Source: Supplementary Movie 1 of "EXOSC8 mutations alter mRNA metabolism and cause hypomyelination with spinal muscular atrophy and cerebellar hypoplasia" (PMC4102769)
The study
The authors study EXOSC8, a core component of the RNA-degrading exosome complex, in patients with an infantile neurological disease, in human cells, in yeast and in zebrafish. In zebrafish they lower exosc8 with antisense morpholinos injected into early embryos, then examine body shape, brain, myelin and swimming.

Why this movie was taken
It is the un-injected control for the motility tests, to be compared with a second movie of morpholino-injected embryos. It shows several whole, live zebrafish embryos at 48 hours post fertilization (hpf) in one field, in a single greyscale panel that appears to be transmitted light, with no fluorescent marker visible. The paper tested swimming and the touch-evoked escape response at this age; whether and when these embryos are touched is not stated in the caption. The strain filmed (golden or islet-1:GFP) is not stated. There are 247 frames; no clock, frame interval or scale bar is given.

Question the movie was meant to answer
How do un-injected embryos behave at 48 hpf, and do they move, and in what way, during the recording?

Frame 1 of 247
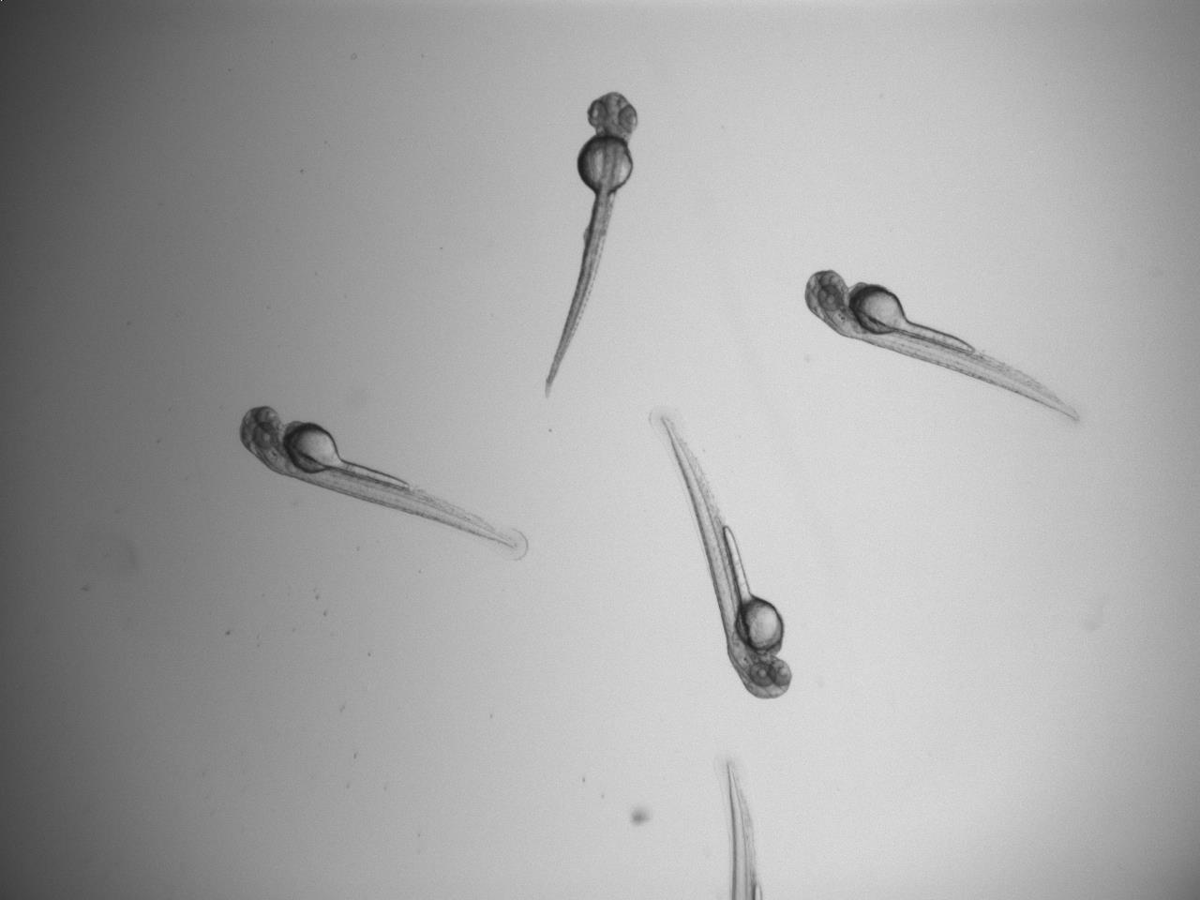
These embryos carry a young but working escape circuit, and the movie tests whether it drives movement when exosc8 has not been knocked down. From other zebrafish work, touch excites Rohon-Beard neurons in the trunk or trigeminal neurons in the head. These can recruit hindbrain reticulospinal cells, including the Mauthner neurons, whose axons drive spinal motor neurons, although touch to the trunk can still evoke the first bend after the hindbrain is removed, through spinal circuits alone (PMC4904276). Segmental muscle on one side then contracts into a fast C-bend, while crossed glycinergic inhibition silences the other side; alternating contractions follow and push the fish away. By 48 hpf the early spontaneous coiling has largely faded, so long rests broken by brief bursts would be expected.

Here four whole embryos and the tail of a fifth lie free of their chorions, with straight or gently curved trunks, formed heads and eyes, and a fin fold around the tail for thrust. The round yolk and its thin extension still feed them. Most lie on their sides, as expected before the swim bladder inflates and postural control matures. Their eyes are pale for this age, which would fit golden fish or pigment suppression, though neither is stated. No body is caught in a bend, so they are probably resting, but one frame cannot show whether they move.

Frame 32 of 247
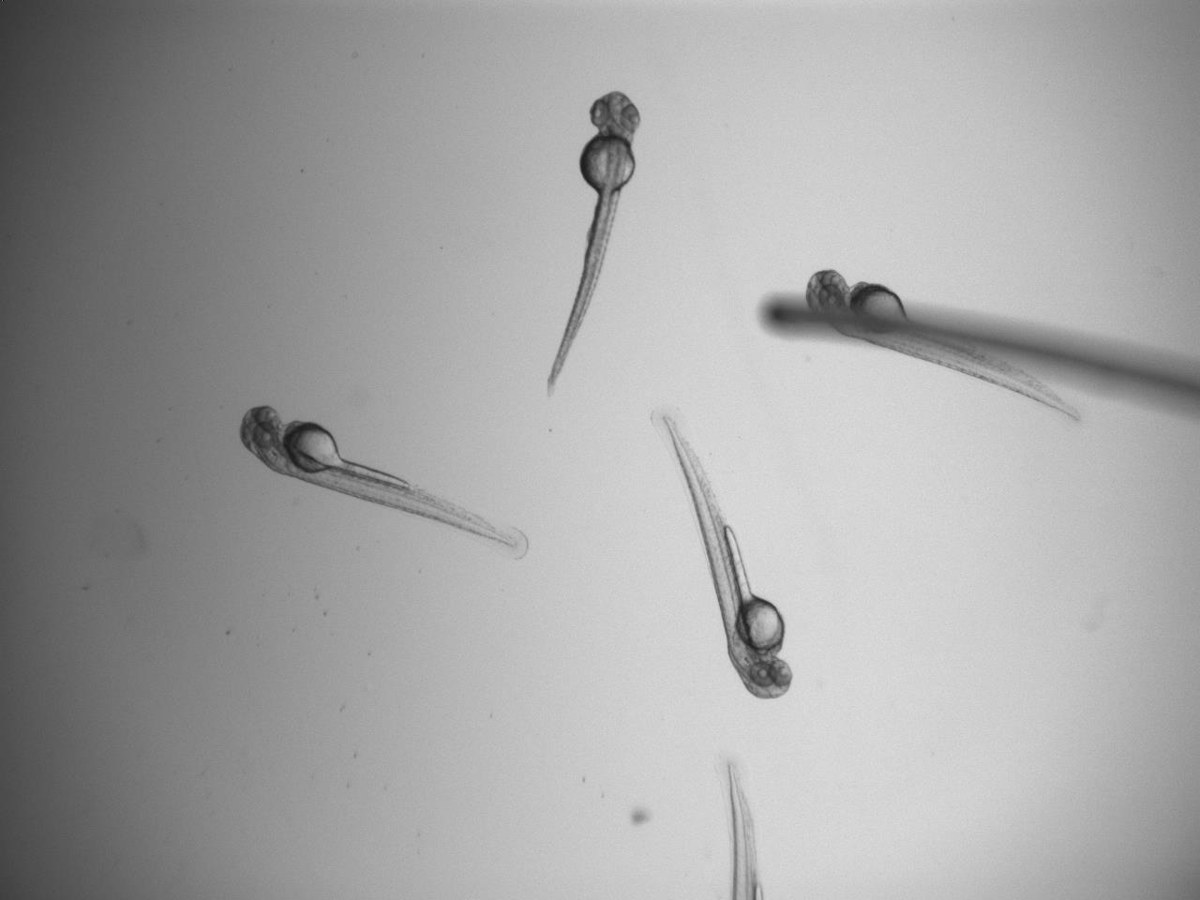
The escape circuit stays silent in all the embryos: trunks, tails and heads hold the same pose throughout, so the rest inferred at the start now has direct support. With early coiling largely over by this age, the motor neurons probably sit below firing threshold until sensory drive arrives.

A blunt probe now enters and passes along one embryo from tail to head, which suggests that this is a touch-evoked test. That embryo does not bend or shift even when the probe lies across its yolk and head. This need not mean a failed reflex: the probe is strongly and evenly blurred while the fish is sharp, with no meniscus around it, so it is probably well above the fish and perhaps still above the water surface. Rohon-Beard and trigeminal endings respond to skin deformation, and a moving shadow alone has evidently not been enough to trigger escape.

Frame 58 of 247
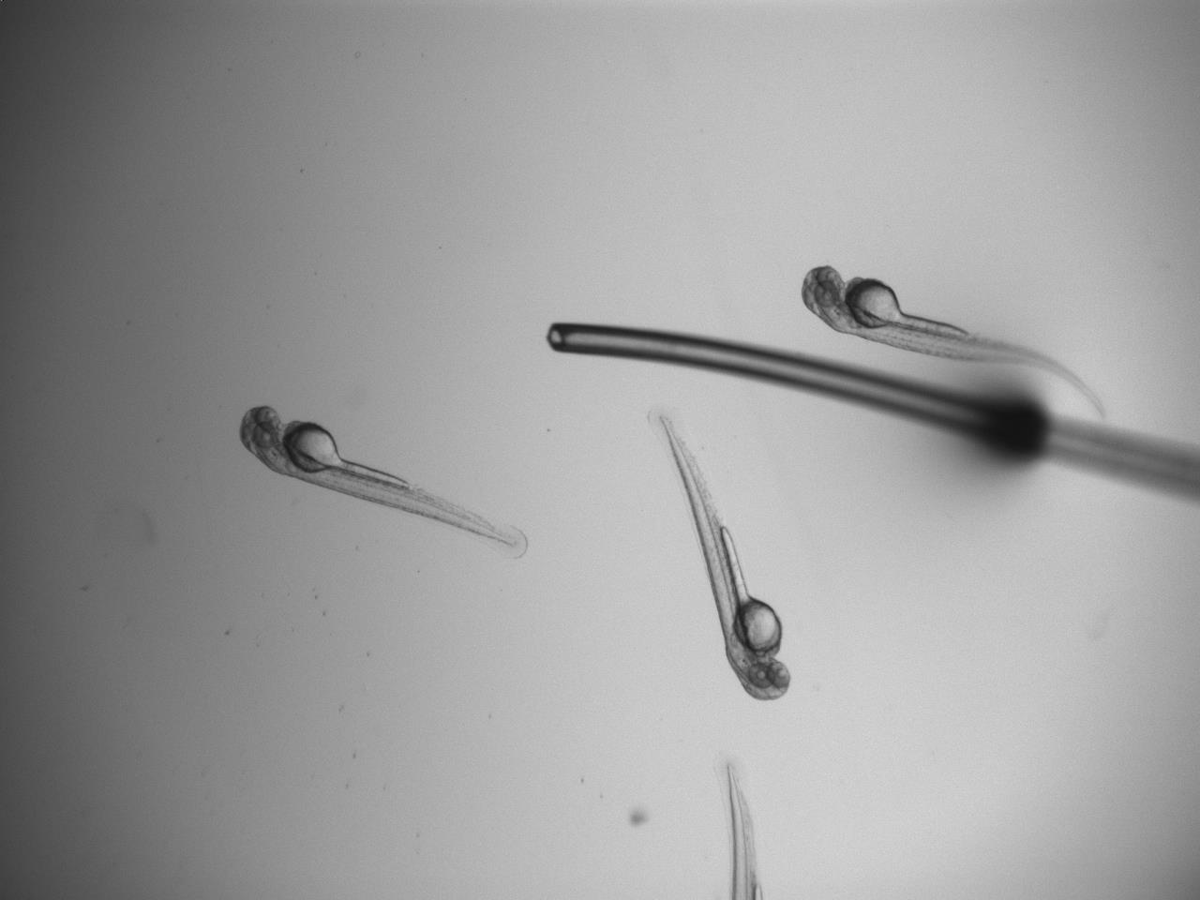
The first escape has now happened, and its bend is visible. The embryo lying on its belly keeps its pose while the sharply focused probe tip reaches the side of its mid-trunk and rests there. One frame later its body is thrown into a strong S-shape, blurred by speed, with the head and yolk carried away from the touched side and the tail hooked back beside the tip; in the next frame it has left the field. Rohon-Beard neurons under the tip probably excited the spinal and reticulospinal circuits. A turn away from the touch is the usual pattern in other zebrafish work (PMC4904276), and the S-shape shows bends on opposite sides of the body at once, as in a wave travelling along it. Touch sensing, motor output and muscle therefore all work in this fish. The exact first instant of the bend still falls between frames.

The other embryos stay put, so the response belongs to the touched animal and was not a general startle to water movement. The fish beside the probe shaft only seems to bend, because the meniscus where the probe enters the water distorts its image.

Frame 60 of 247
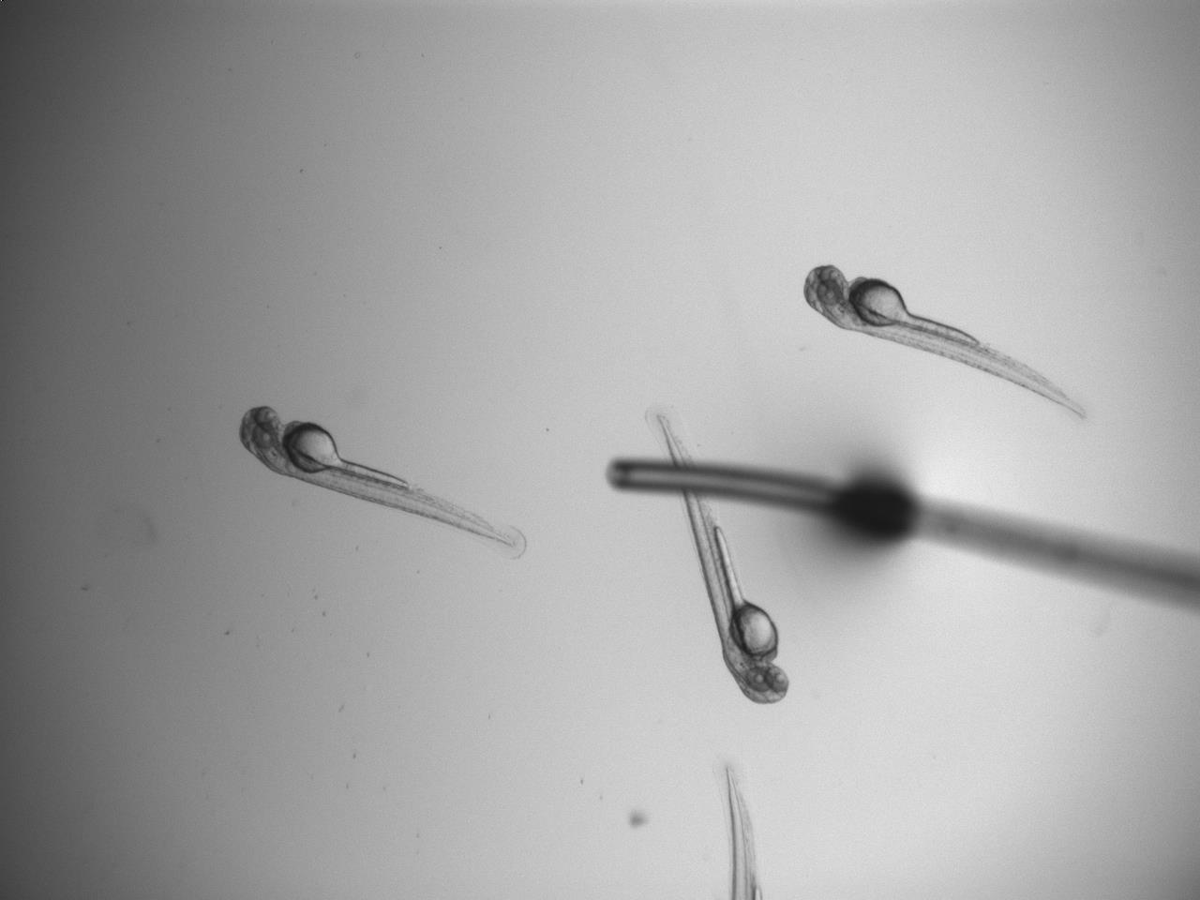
The remaining embryos stay at rest, and no new escape has begun. The probe now crosses above the tail of the embryo in the middle, yet that fish keeps its straight trunk and position. The probe tip is under water but blurred while the tail is sharp, so it probably has not pressed the skin, and Rohon-Beard endings there have little deformation to report. Nearby water movement is apparently too weak to recruit the escape circuit; in other zebrafish work, lateral line hair cells, which sense flow, are only beginning to mature at this age. A response delayed beyond this frame is still possible.

The fish that lay beside the probe shaft looks gently curved again once the meniscus moves off, without any swimming or turning. That supports reading its apparent tail bend as refraction, not muscle contraction. The escaped embryo has not come back into view, so the length of its swim remains unknown.

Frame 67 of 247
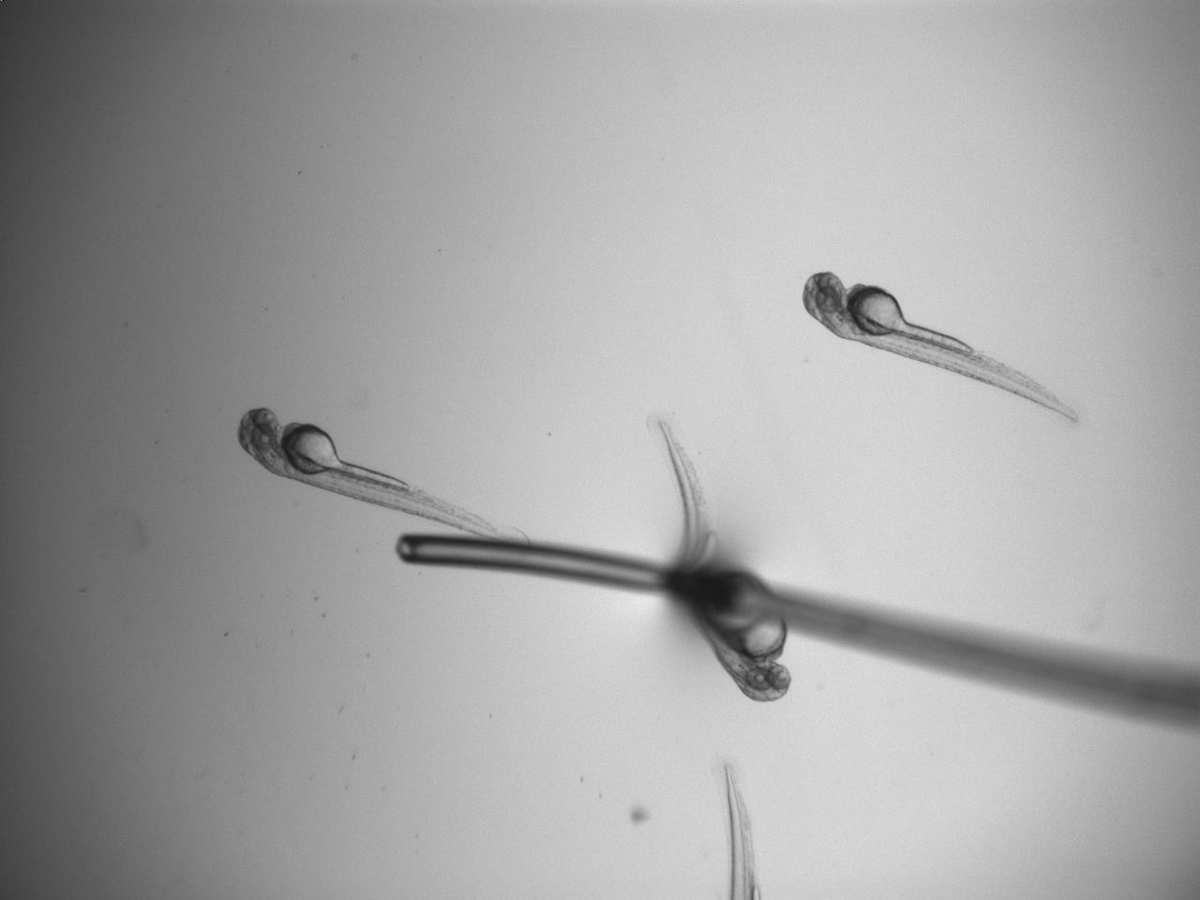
The escape circuit is still silent in the remaining embryos, but a second one is now being tested: the probe reaches the tail of the embryo beyond the middle fish and comes to lie alongside it. The probe tip is sharper than before, so it is probably close to the depth of the fish. The end of the tail sits slightly displaced beside it while head, yolk and anterior trunk hold their pose. This fits the thin fin fold being nudged passively, or a slight optical shift, better than a C-bend, which would sweep the trunk. If the skin is touched, Rohon-Beard endings in the tail have either not yet reached threshold or only just begun to fire.

The middle embryo has not contracted either. Its sharply curved tail and warped yolk appear only where the meniscus crosses it, while its head and tail tip stay almost in place, again pointing to refraction.

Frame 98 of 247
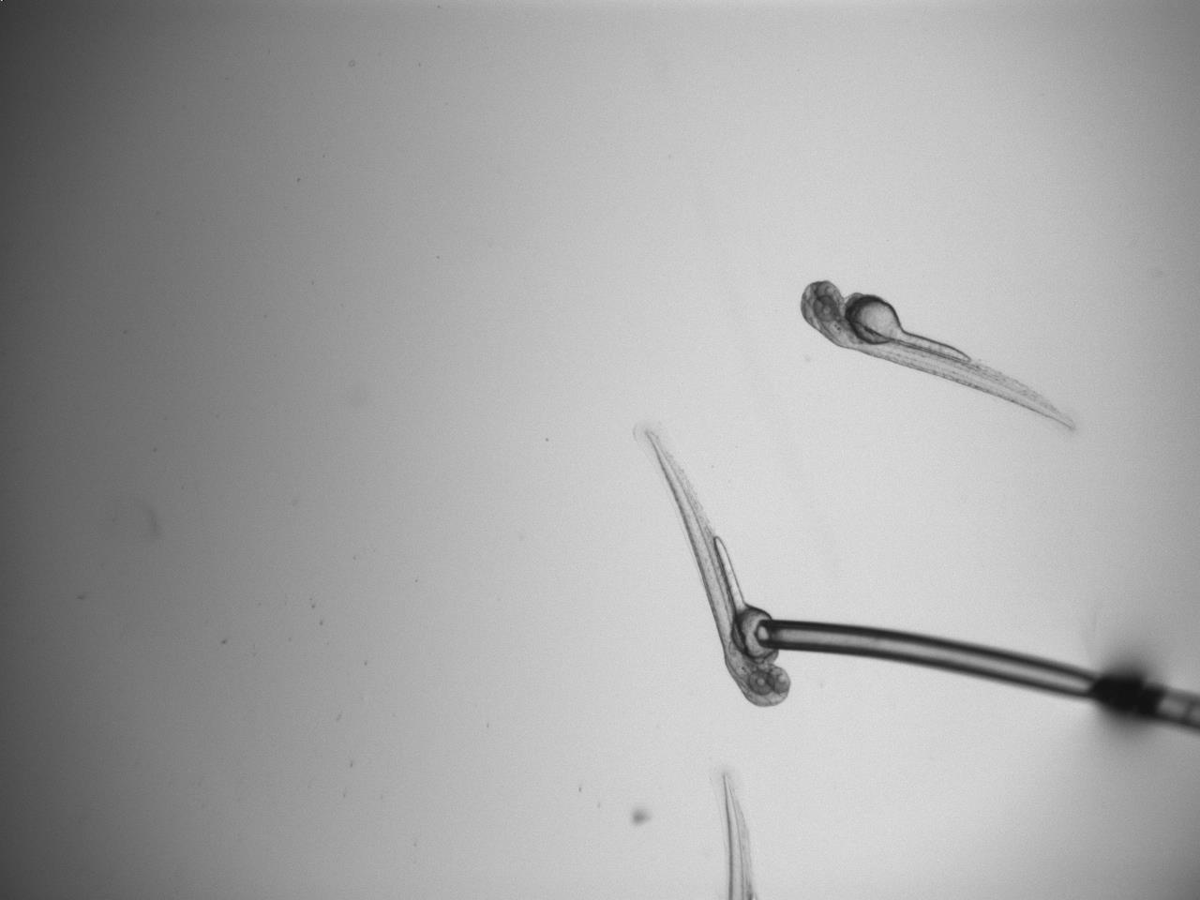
A second embryo has now escaped, with its swimming strokes in view. The sharp probe first slides forward along its tail and trunk to the yolk and past the head while the fish holds its pose. As the probe draws back along the flank, the body shifts sideways away from the shaft and curls, its tail sweeping to the far side. One frame later the fish has travelled about a body length head-first with the tail still curved, and it is then gone. Several frames of contact were tolerated first, so the early touch was probably too gentle, and renewed rubbing along the flank probably brought enough Rohon-Beard input to recruit the swim circuits. This fish, like the first, pairs touch sensing with propulsive swimming.

The middle embryo shows no contraction during its neighbour's escape. It drifts by only a few per cent of its length, probably in stirred water, and is straight again now that the meniscus has moved off, confirming that its apparent bend was refraction. The sharply focused probe tip has just reached its yolk from the side. No bend has begun, so contact may be only starting, or may still be below threshold.

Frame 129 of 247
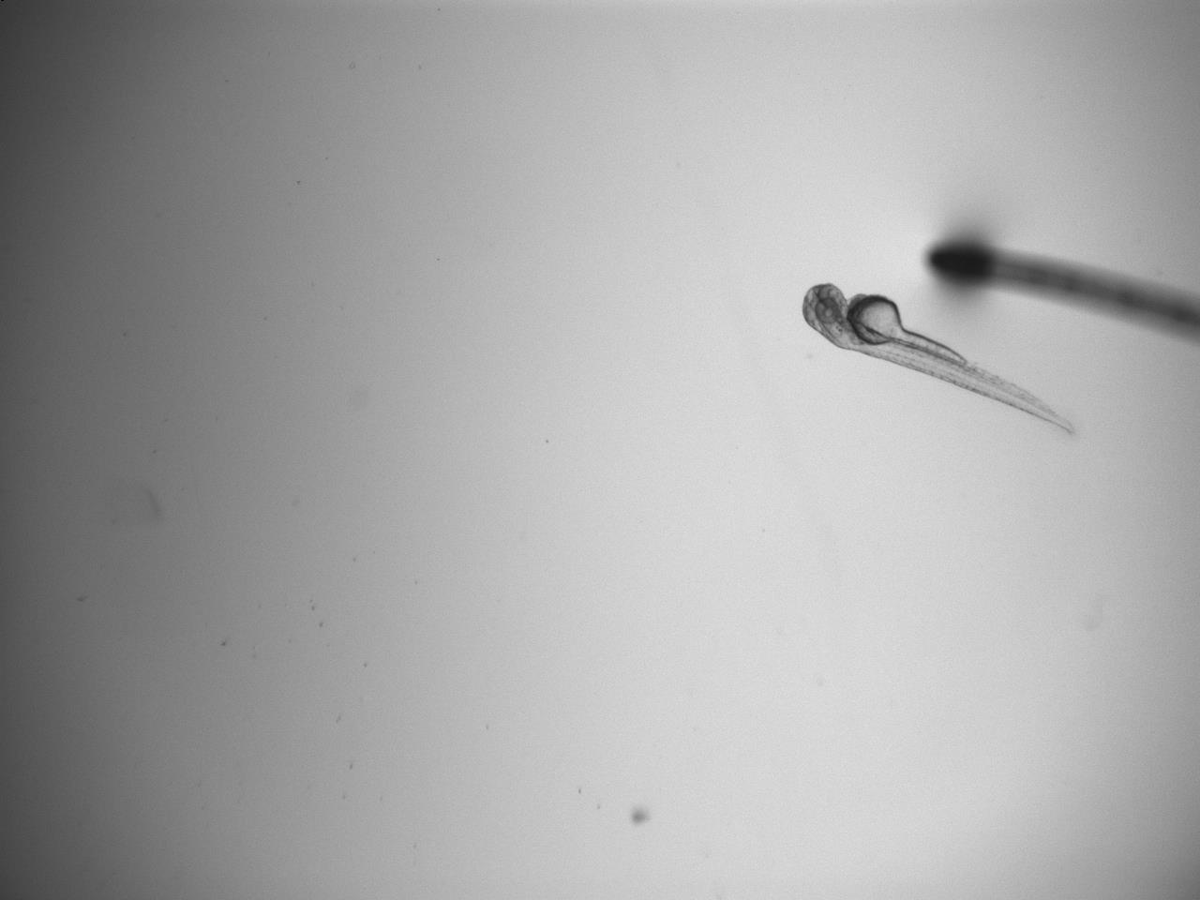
A third embryo has escaped. The probe tip presses its yolk and at first only tilts the straight trunk passively. In the next frame the fish has swung its head away from the probe and is curved and blurred by speed, with its tail still beside the tip; one frame later only a curved tail remains at the edge of the field. Skin over the yolk is probably innervated by trigeminal or anterior Rohon-Beard endings, so touch there seems to reach the same swim circuits as touch along the flank. All three clearly touched fish have now swum out of view, the first and third with the head turning away from the touched side.

The fish seen only by its tail stayed put as this neighbour swam past it, then left within a single frame much later. No probe was in the field then, but it had gone out of view past the edge where this fish's body lay and later came back from there. An unseen touch is therefore more likely than spontaneous firing, though neither can be proved.

The last whole embryo has rested throughout, showing that its neighbours' escapes did not trigger its own. The probe now returns near its yolk, but the blurred tip is probably only meeting the water surface, so its touch reflex is not yet being tested.

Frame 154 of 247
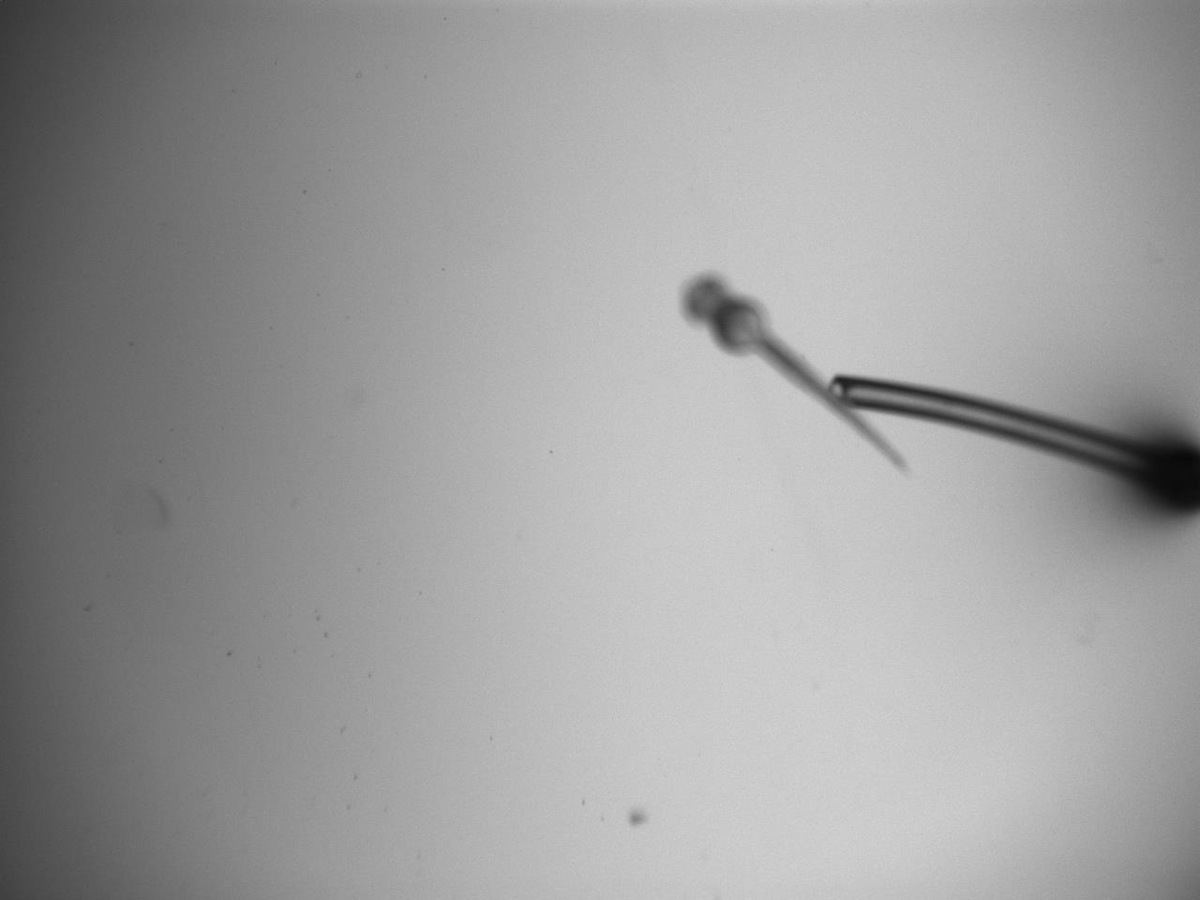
The last whole embryo now answers touch with a brief swimming bout, in which muscle-driven bends are visible. Before that it tolerates the sharply focused probe lying across its trunk and then touching the rear of its yolk, shifting only slightly, so those contacts were probably too gentle or gradual to bring the skin endings to threshold. While the tip stays at the yolk, the head rolls and the tail starts to sweep. In the next frame the trunk has swung away with a hooked tail, then it forms a broad C, and by the final frame it is straight. Successive bends of different shape show active trunk muscle, so Rohon-Beard or trigeminal input has recruited the swim circuit here. A passive push cannot produce them.

The bout is weak in effect. The fish ends less than half a body length from where it began, having moved mostly during the last strokes. It has also rolled off its side, so its trunk is now seen as a narrow, midline rod, and its whole body is blurred while the probe stays sharp, which fits a fish lifted off the bottom. The roll probably comes from thrust without mature balance control. Whether it will swim farther remains open.

